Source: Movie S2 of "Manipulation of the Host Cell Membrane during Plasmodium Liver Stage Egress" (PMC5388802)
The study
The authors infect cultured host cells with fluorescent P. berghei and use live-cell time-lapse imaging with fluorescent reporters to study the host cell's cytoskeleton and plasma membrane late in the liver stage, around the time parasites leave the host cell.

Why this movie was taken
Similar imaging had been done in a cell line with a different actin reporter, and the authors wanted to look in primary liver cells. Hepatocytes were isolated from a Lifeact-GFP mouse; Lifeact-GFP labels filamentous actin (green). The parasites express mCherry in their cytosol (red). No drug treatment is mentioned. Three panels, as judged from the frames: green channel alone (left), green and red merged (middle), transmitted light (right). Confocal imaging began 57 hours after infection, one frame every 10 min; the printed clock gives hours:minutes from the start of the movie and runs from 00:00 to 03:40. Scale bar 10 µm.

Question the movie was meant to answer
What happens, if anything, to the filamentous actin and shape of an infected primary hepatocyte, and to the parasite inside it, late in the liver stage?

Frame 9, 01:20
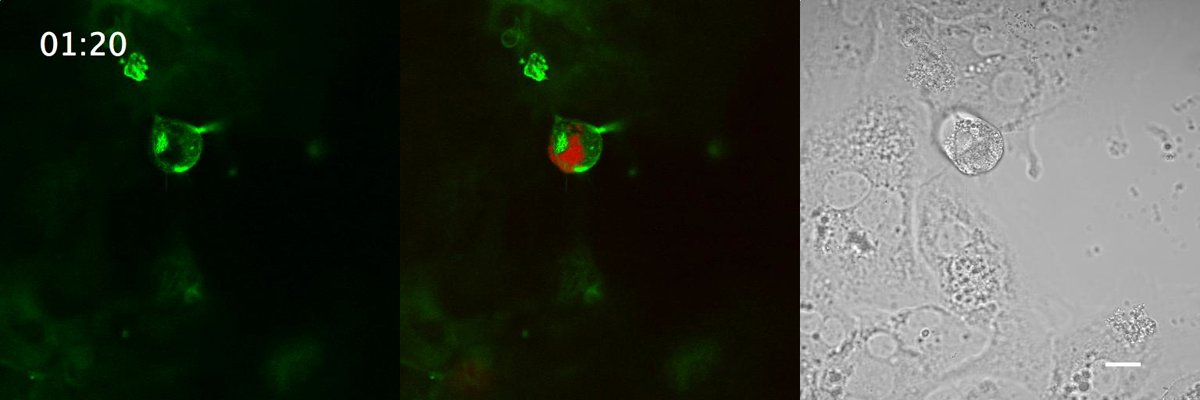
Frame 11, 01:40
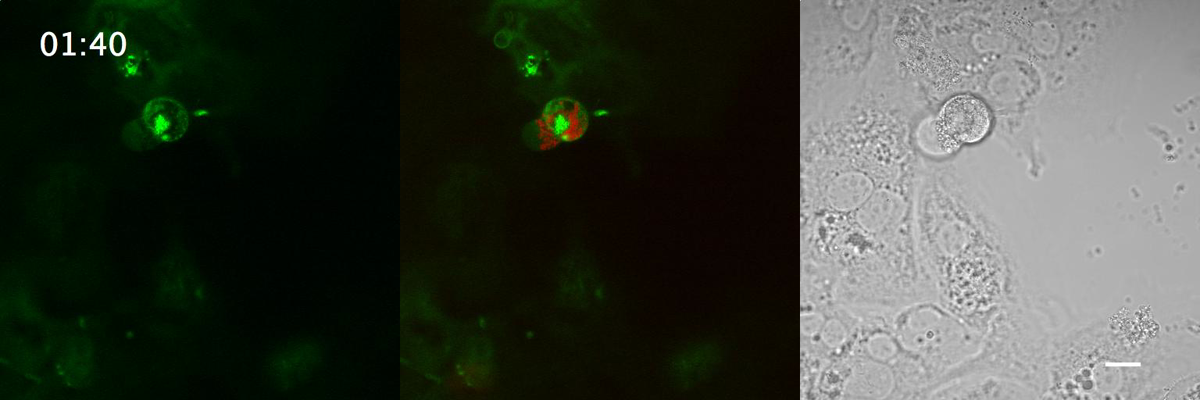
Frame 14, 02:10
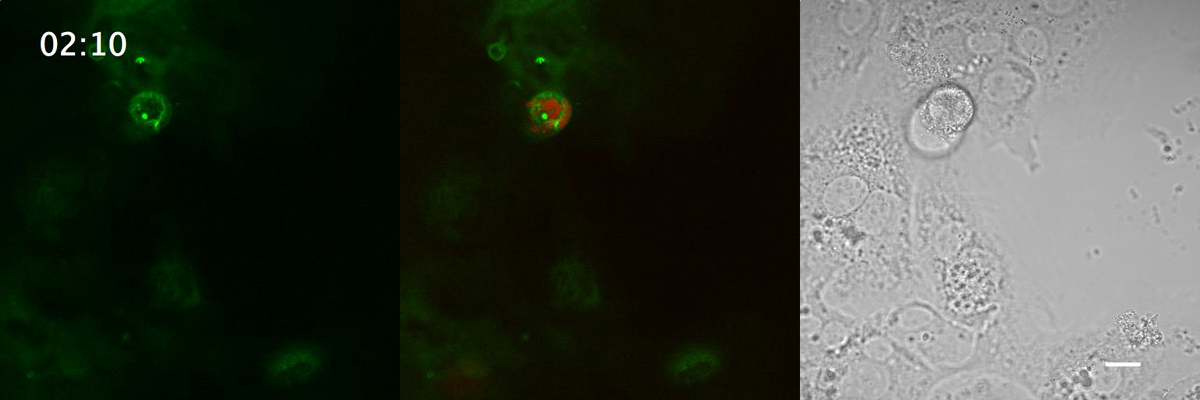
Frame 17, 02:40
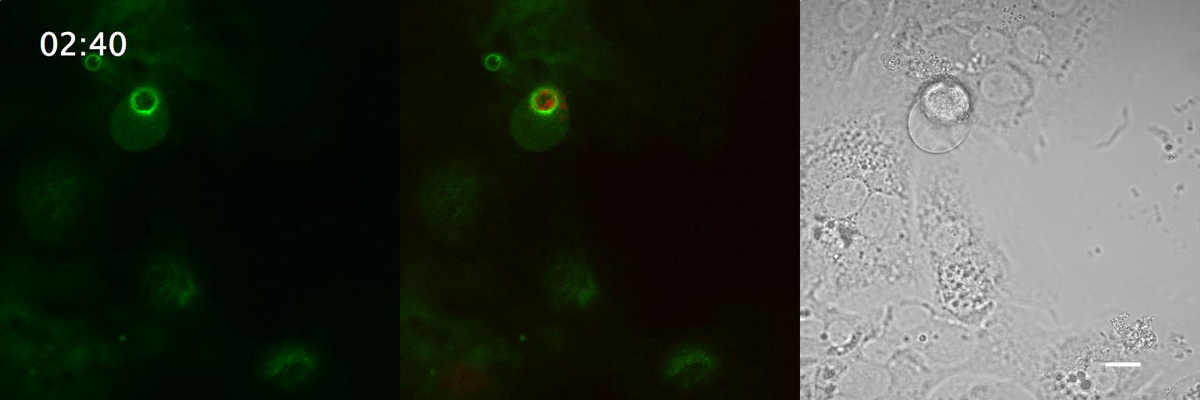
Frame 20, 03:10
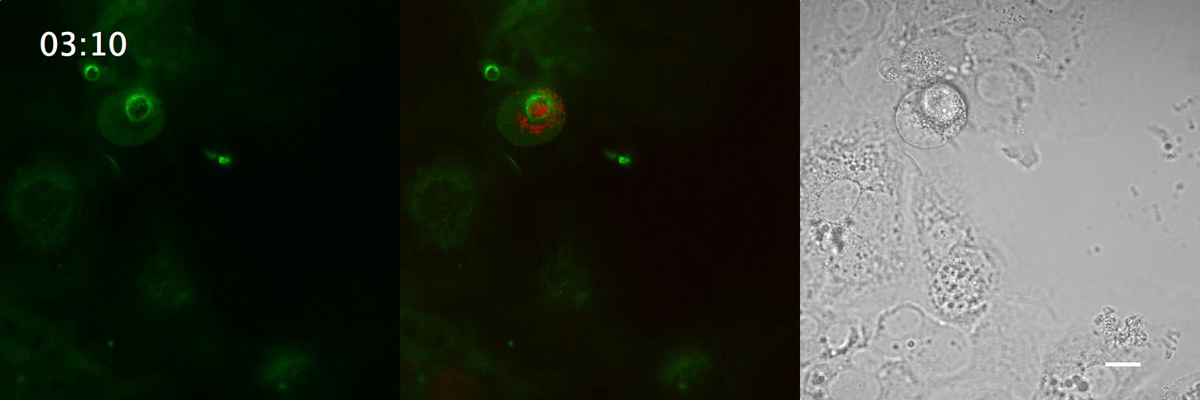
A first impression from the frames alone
Actin cortex separates from the plasma membrane and contracts into a small closed shell inside the cell. Seen: the bleb never gains a Lifeact rim in over two hours, while the Lifeact ring narrows from about 12 µm at 01:40 to about 6-7 µm, brightens and ends as a thick internal shell. The outer membrane still holds diffuse reporter. Established: ordinary blebs rebuild a cortex and retract within minutes. Inference: the membrane has lost cortex tethering and the capacity to rebuild actin, while the detached cortex stays contractile. Actin is therefore uncoupled and gathered inward rather than simply depolymerised. Alternative: some of the ring could be new actin assembled around parasite or organelle material, because focus shifts between 01:50 and 02:10.

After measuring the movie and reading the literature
Detached actin shell shrinks inside infected liver cell
As malaria parasites prepare to leave a cultured liver cell, the cell's actin layer comes off the outer membrane and draws in to a small bright ring, which the source paper already reports; what pulls it in was not tested.

What cannot be tested comes first. The movie is one optical plane, without a membrane dye, myosin probe or inhibitor, and the paper's movie list has no uninfected control. So whether the shell is closed, what force narrows it, and why the membrane lets go remain open.

What is seen, in the one infected hepatocyte filmed in focus: it rounds up with a Lifeact rim. A pale crescent appears outside that rim at 01:20, and from 01:30 a smooth bubble of membrane stands beyond it, holding diffuse green. Profiles show no actin line at the bubble's edge. The rim ratio is below 0.9 in 7 of 9 frames, against 1.5-1.6 on the intact cortex of the same cell; two frames (1.08, 1.28) go the other way, perhaps because rays touch the shell. The bubble is out of plane at 01:50-02:00, so its bareness is sampled rather than followed.

Meanwhile the ring narrows. Its ridge goes from about 10 to about 6 µm. Its outer edge shrinks less and unevenly, 12.6 to about 10 µm, and only 11.5 to 10.3 once focus is sharp. The reader's 12 to 6-7 µm mixes the two. The wall brightens, but summed signal wanders by a third without a trend, so gathering of old actin is favoured, not proven. Bright actin bodies inside the cell beforehand leave room for some added actin.

The same course appears in the HeLa cell of Movie S1, making 2 of 2 untreated infected cells that could be judged. Movie S9 leaves focus. The E64-treated cell of S3 forms no compact body, though it ends dim with a smaller, blurred ring.

The paper already makes this its main finding: actin separates fully and collapses to the centre, in hepatocytes too, with 189 detached hepatocytes counted, and phalloidin confirmation in HeLa. Fig. 1, which belongs to this movie, was opened, as were Figs 2 and 6. The hollow stage and its pace are undescribed detail. The nearest other paper opened, on T. cruzi egress, describes actin degradation instead.

One lead remains. A single small body nearby, without clear red, has a Lifeact ring whose peak rises from 76 to 238 beside a growing bubble. Its size change is about 10% by one measure and absent or mixed by others, and a few red pixels appear late. It raises, but does not support strongly, the idea that detachment may occur without parasites inside. An uninfected Lifeact culture filmed the same way would decide.

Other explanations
1. New actin around vacuole, nucleus or parasites: about 12% as the main source. For: separate bright Lifeact bodies inside the cell at frames 8-14, late one-sided thickening, brightest frame last (ring 172). Against: ring follows on from the old rim; no steady rise in summed signal. A mixture is open and not separable without actin-turnover data.
2. Slice or focus change through an unchanged cortex: about 3% for separation, about 15% as a major part of the apparent shrinkage. For: focus shifts at 01:50-02:10, the cell lifts, and outer-edge loss after 02:20 is only about 10%. Against: membrane lies clear of the ring in one plane; ridge narrows 8.4 to 5.9 µm after 02:20.
3. Elastic recoil or cross-linking rather than myosin: not separable here; about 40%.
4. General dying-cell or fragment behaviour not needing parasites: about 20% as a sufficient cause. For: 1 small body without clear red looks similar. Against: its shrinkage is weak, its origin unknown, some red pixels appear; the paper's E64 counts (221 untreated, 232 treated detached cells) link detachment to complete vacuole rupture, with the caveat it gives that E64 may act on other proteases.

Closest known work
PMC5388802 (source, opened): same movie, same claim; left over are only ring sizes over time and the hollow stage. Nearest other paper opened: PMC8262949 (keyword passages), T. cruzi egress with host actin cages and protease-driven loss; there actin is degraded, here it detaches and gathers. PMC6056535 (keyword passages): blebs from abLIM1 loss regain F-actin and retract, the contrasting ordinary case. PMC3164640 (keyword passages): liver-stage egress membranes; no actin collapse in the passages returned. Seen as abstract openings only: PMC4632591, PMC7817837 (blebs rebuild cortex), PMC12139798 (cortex detachment in vesicles).

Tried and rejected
Ring fits at frames 10, 11, 22 and early fits of the small body locked onto wrong structures. Whole-cell area merged with haze. Red pixels inside the ring (596 to 121, frames 12-23) not used as proof of parasite escape, since ring size and focus change. Summed signal not used as proof of conservation: aperture shrinks and values vary by a third. The claim that the small body 'does the same' was narrowed after seeing mixed size and red readings. Seven word searches found no other report of a detached cortex gathering in dying hepatocytes; weak evidence of absence.

